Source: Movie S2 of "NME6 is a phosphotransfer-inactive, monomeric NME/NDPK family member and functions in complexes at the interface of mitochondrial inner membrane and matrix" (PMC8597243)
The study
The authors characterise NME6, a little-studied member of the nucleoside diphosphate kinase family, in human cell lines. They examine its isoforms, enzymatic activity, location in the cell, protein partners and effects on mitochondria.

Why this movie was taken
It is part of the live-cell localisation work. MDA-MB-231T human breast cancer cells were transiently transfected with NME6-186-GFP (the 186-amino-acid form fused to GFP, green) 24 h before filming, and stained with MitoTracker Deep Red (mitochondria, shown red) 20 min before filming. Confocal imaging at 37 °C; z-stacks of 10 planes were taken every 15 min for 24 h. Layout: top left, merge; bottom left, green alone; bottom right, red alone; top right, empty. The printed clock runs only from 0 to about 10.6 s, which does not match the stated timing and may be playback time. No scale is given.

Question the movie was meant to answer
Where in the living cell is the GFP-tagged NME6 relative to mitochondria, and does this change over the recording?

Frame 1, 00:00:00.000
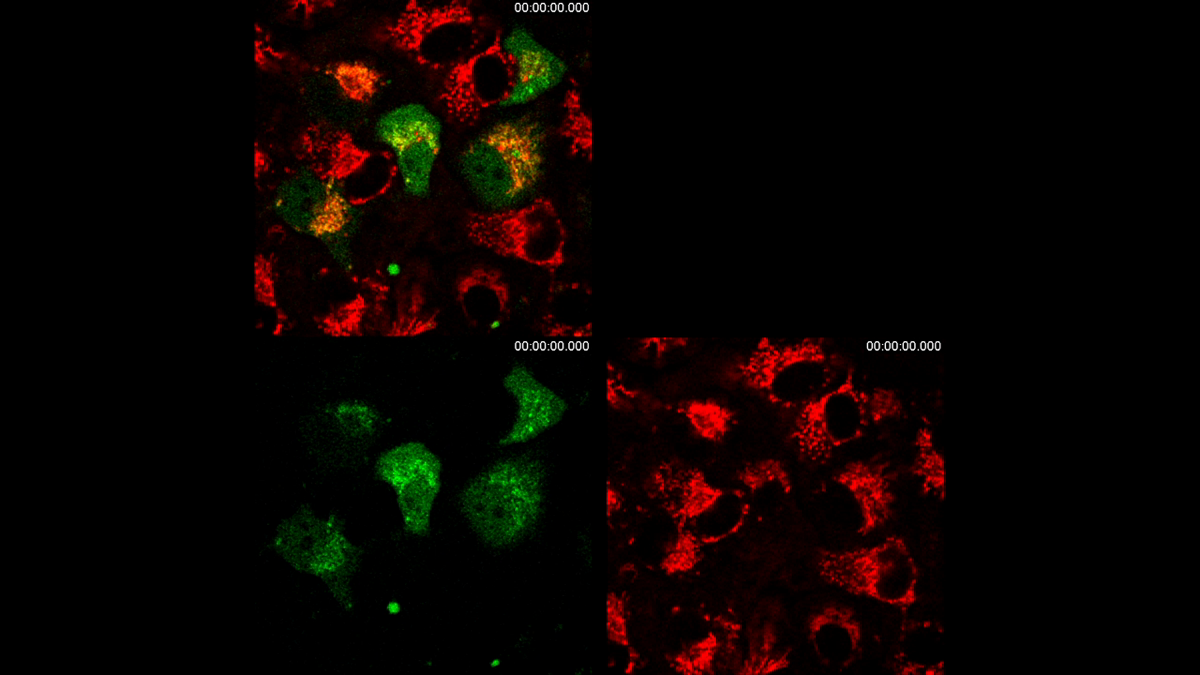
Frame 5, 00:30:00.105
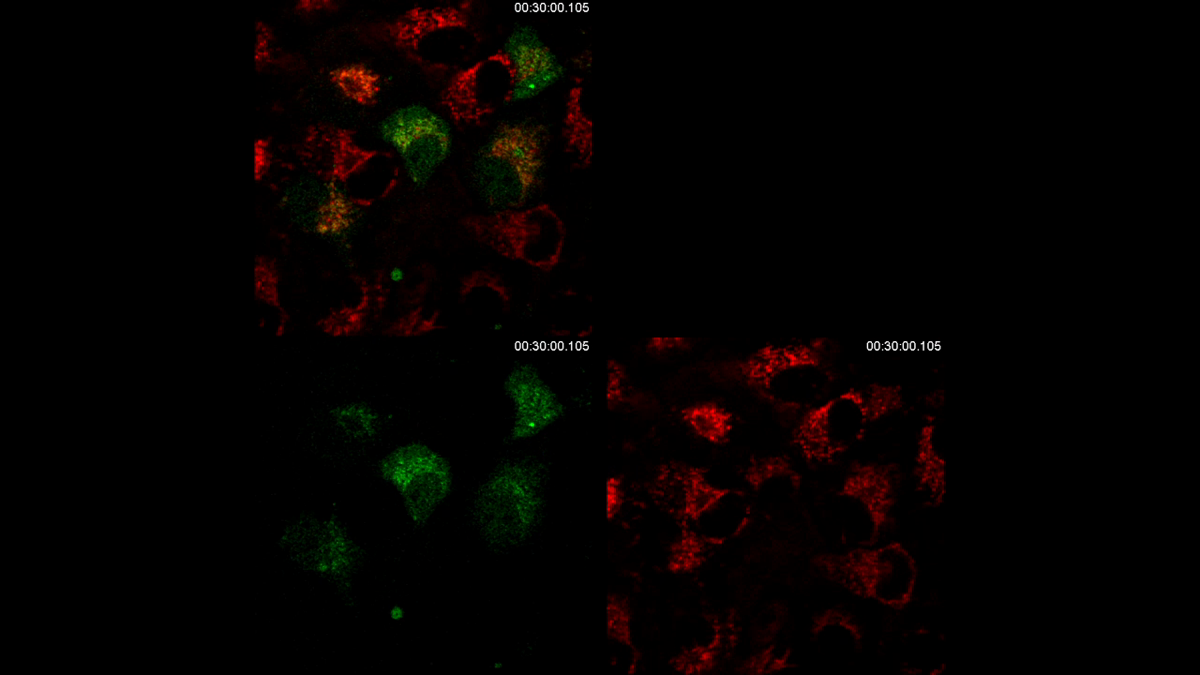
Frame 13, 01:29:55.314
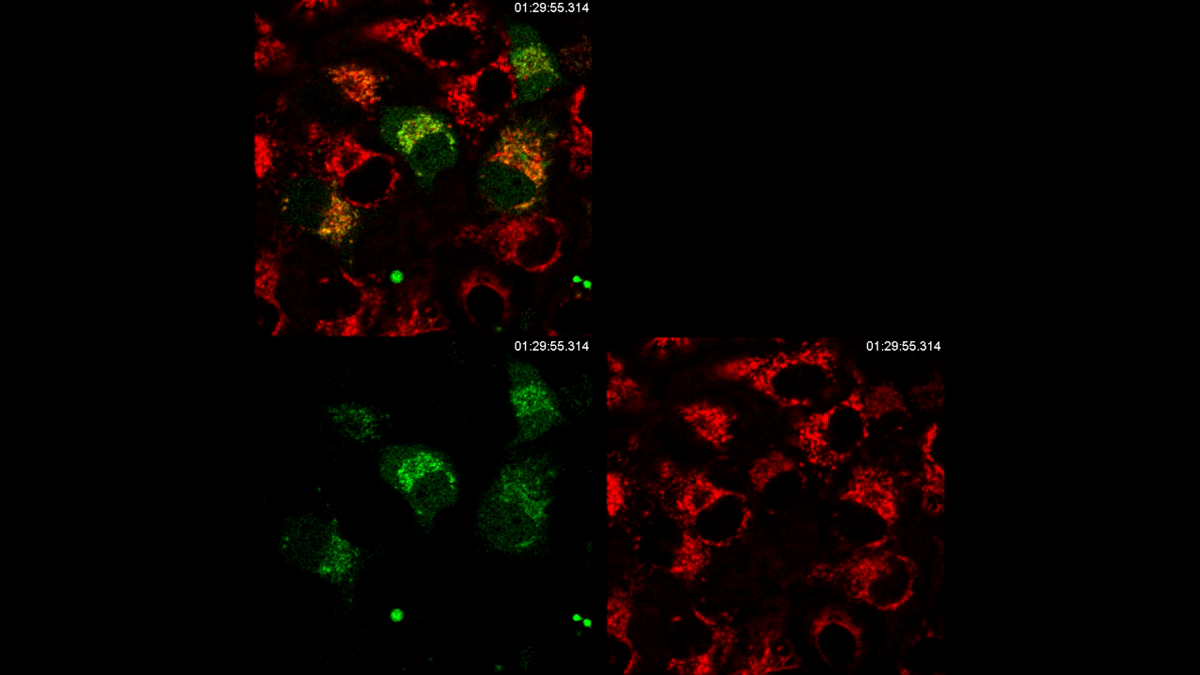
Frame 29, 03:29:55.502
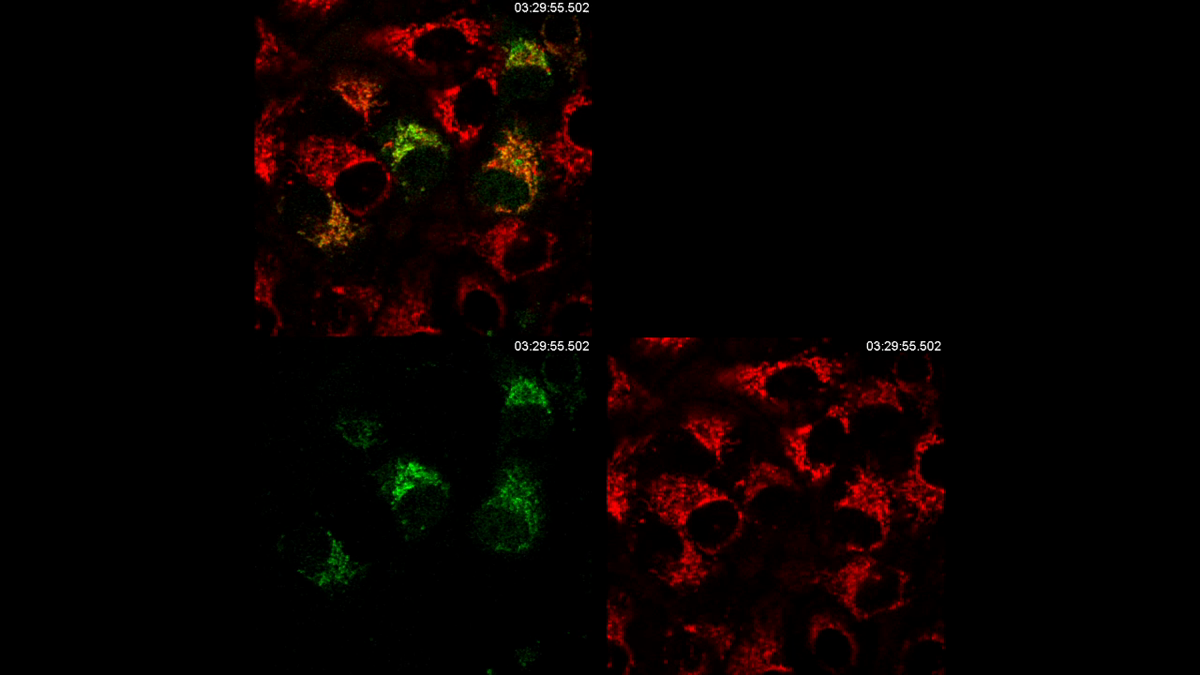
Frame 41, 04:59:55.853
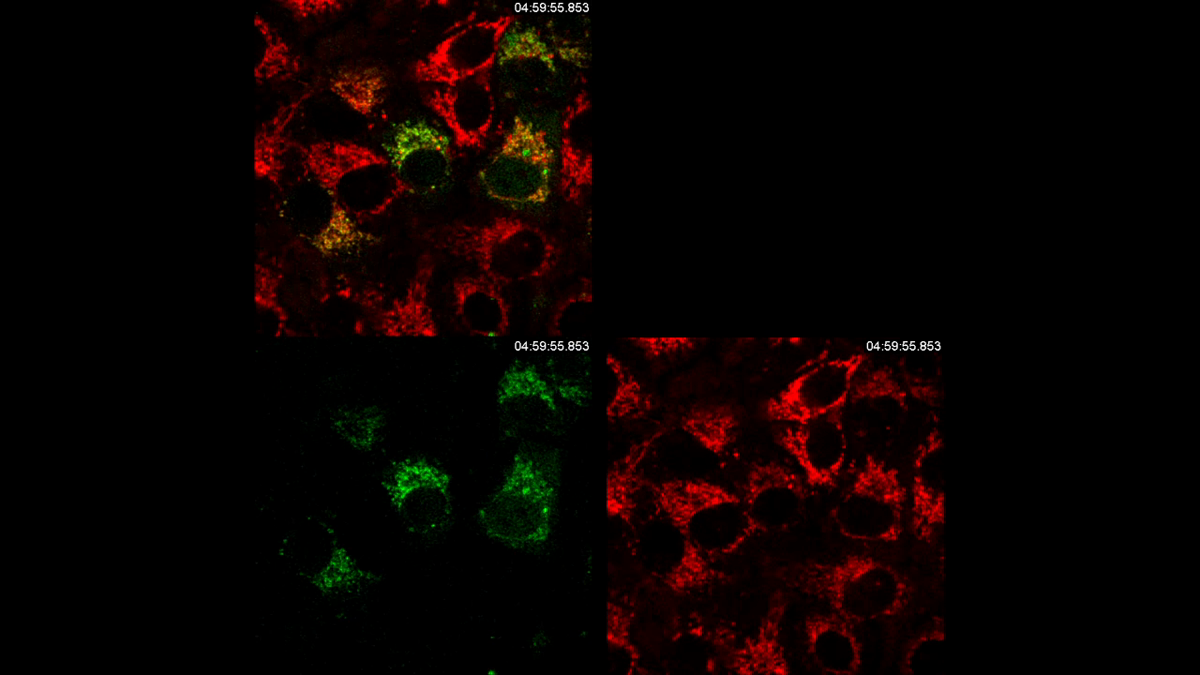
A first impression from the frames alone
The extramitochondrial NME6-GFP pool empties and then refills far above its starting level, but only in two cells. Seen: both nuclei and cytosols start hazy, are nearly empty by about 3.5-7 h, and refill from about 8-9 h to a flood by 18-19 h. The faint expressers empty and stay empty, with GFP on mitochondria. Inference: a single decaying burst of transient expression does not predict a reversal. Import or degradation may have a capacity that only high producers exceed, or import may fail in these two cells. Accumulation without a change in localisation rules would look similar. Focus alone is unlikely, because the haze survives the plane changes at 12.25 and 19.75 h.

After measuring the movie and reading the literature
Protein outside mitochondria drains, then returns in two cells
In one film of cancer cells, a tagged mitochondrial protein that also lay in the nucleus and cytosol drained from there in 5 of 5 measured cells, then built up again in 2 of them, for a reason the film cannot settle.

The tests that would give the cause cannot be run on this file: whole-stack sums, blocking protein synthesis or degradation, separating old from new protein, and an unrelated matrix-GFP control. What follows is a confirmed pattern with an undecided cause.

The paper says NME6-GFP stays on mitochondria for a day. The movie shows that it also starts in the nucleus and cytosol. Nuclear green drains in 5 of 5 measured cells. In the central cell it falls from 75 to 2 display units by 6 h and in the upper-right cell from about 52 to 3 by 4.5 h, while mitochondrial green remains. The lower-left and upper-left cells empty and stay empty; the right cell empties more slowly. In 2 of 5 cells the pool returns from 7-8 h. It ends far above its start only in the upper-right cell (3.6 times); the central cell ends at 1.15 times.

Focus and display do not create this: untransfected nuclei stay at zero and the nuclear-to-mitochondrial ratio swings more than sevenfold. They do distort it: refocusing drops the upper-right value by 22-28%, dark values are clipped, and bright ones saturate after 18 h.

Elsewhere, the pool drains in 3 of 3 scored HeLa cells and 3 of 5 RKO cells. One RKO cell rises, falls and rises again.

My leading account, at about 55%, is that the pool is short-lived, so it follows recent synthesis, and that synthesis fell around the start of imaging and resumed in two cells. This is inferred. The production curve I computed assumes constant clearance, and the trigger, perhaps washing, staining and a change of medium, is a guess.

Several measurements lean towards the first reader's idea of limited capacity. Mitochondria gain less green per unit of soluble green in the late refill, and a flooded RKO cell clears more slowly than a neighbour, 0.26 against 0.45 per hour. Against it, the right cell began with a similar pool and never flooded. Linear and saturable import fit too similarly to choose, with only 4-7 effectively independent points per cell. MitoTracker is not lost during the refill in either cell, a weak argument against import failure.

The nearest work opened shows non-imported yeast proteins entering the nucleus and being degraded. Left as new is an unprovoked drain and return in two human cells of one movie. No paper figure opened plots it. Its main use is as a caution about the phrase 'stable mitochondrial localisation'.

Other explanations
1. Import or degradation capacity exceeded in high producers, alone or with rising production (about 28%). For: falling mitochondrial gain per soluble exposure and slower clearance in the flooded RKO cell. Against: the right cell began like the upper-right cell (44 vs about 52), held more soluble green at 5 h and never flooded, so starting load does not decide fate; mitochondrial green still rises; model comparison undecided.
2. Import failure by depolarisation (about 7%). Against: MitoTracker relative to untransfected pixels is about 0.9-1.3 in the central cell and 0.8-1.6 in the upper-right cell, with no loss during refill. Weak test: the dye is retained, and upper-right ends at 0.86-0.90.
3. Stable free GFP from cleavage or internal start (about 5%, late phase). Against: the early pool is far too short-lived for stable EGFP (established knowledge); the late pool is untested.
4. Focus, gain, display or bleaching artefact for the whole event (about 3%). Against: dim cells do not brighten with the flood, untransfected nuclei stay at zero, ratios change over sevenfold. For: refocus steps shift the upper-right value by 22-28%.
5. Cell swap or division (about 2%). Against: both cells continuous, no division seen.

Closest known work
Nearest: PMC7993989 (opened in passages): yeast; non-imported Ilv2-GFP goes to the nucleus and is degraded by the proteasome. Same: a short-lived extramitochondrial pool that includes the nucleus. Different: yeast, provoked with FCCP. Left as new: unprovoked drain then return in single human cells (2 of 5 here), for NME6, cause unknown.
PMC8597243 (source, opened): same movie, reports stable mitochondrial localisation.
PMC13182270 (opened in passages): review; block or overload of import leaves precursors in cytosol and nucleus.
PMC5775383 (opened in passages): single-cell kinetics after transient GFP transfection, with high-producer heterogeneity; gradual increase of plain GFP, no drain and return in the passages read.
PMC11312278, PMC11395177, PMC10505918 (opened in passages): NME6 is a matrix protein; the first two note no canonical targeting sequence; no soluble-pool dynamics found.
PMC10068336 (search hit, not opened): yeast cytosolic precursor stores.

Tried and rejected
Rejected as sole cause: display scaling, focus, gain drift, cell swap, starting load (right cell is a counterexample), MitoTracker loss (not seen in either refilling cell, weak test).
Undecided: linear against saturable import. Block cross-validation 10.3 against 9.6 (central) and 12.6 against 13.6 (upper right); fits to 11 h predict 11-16 h about equally badly (errors 10-13). My earlier statement that the linear rule was adequate was too generous.
Dropped: mitochondrial content as total minus nuclear level times area at 0 h (over-subtracts); HeLa edge cell (untrackable).
Literature searches found no drain and return of a mitochondrial GFP fusion in single mammalian cells; this covers titles and abstracts only.

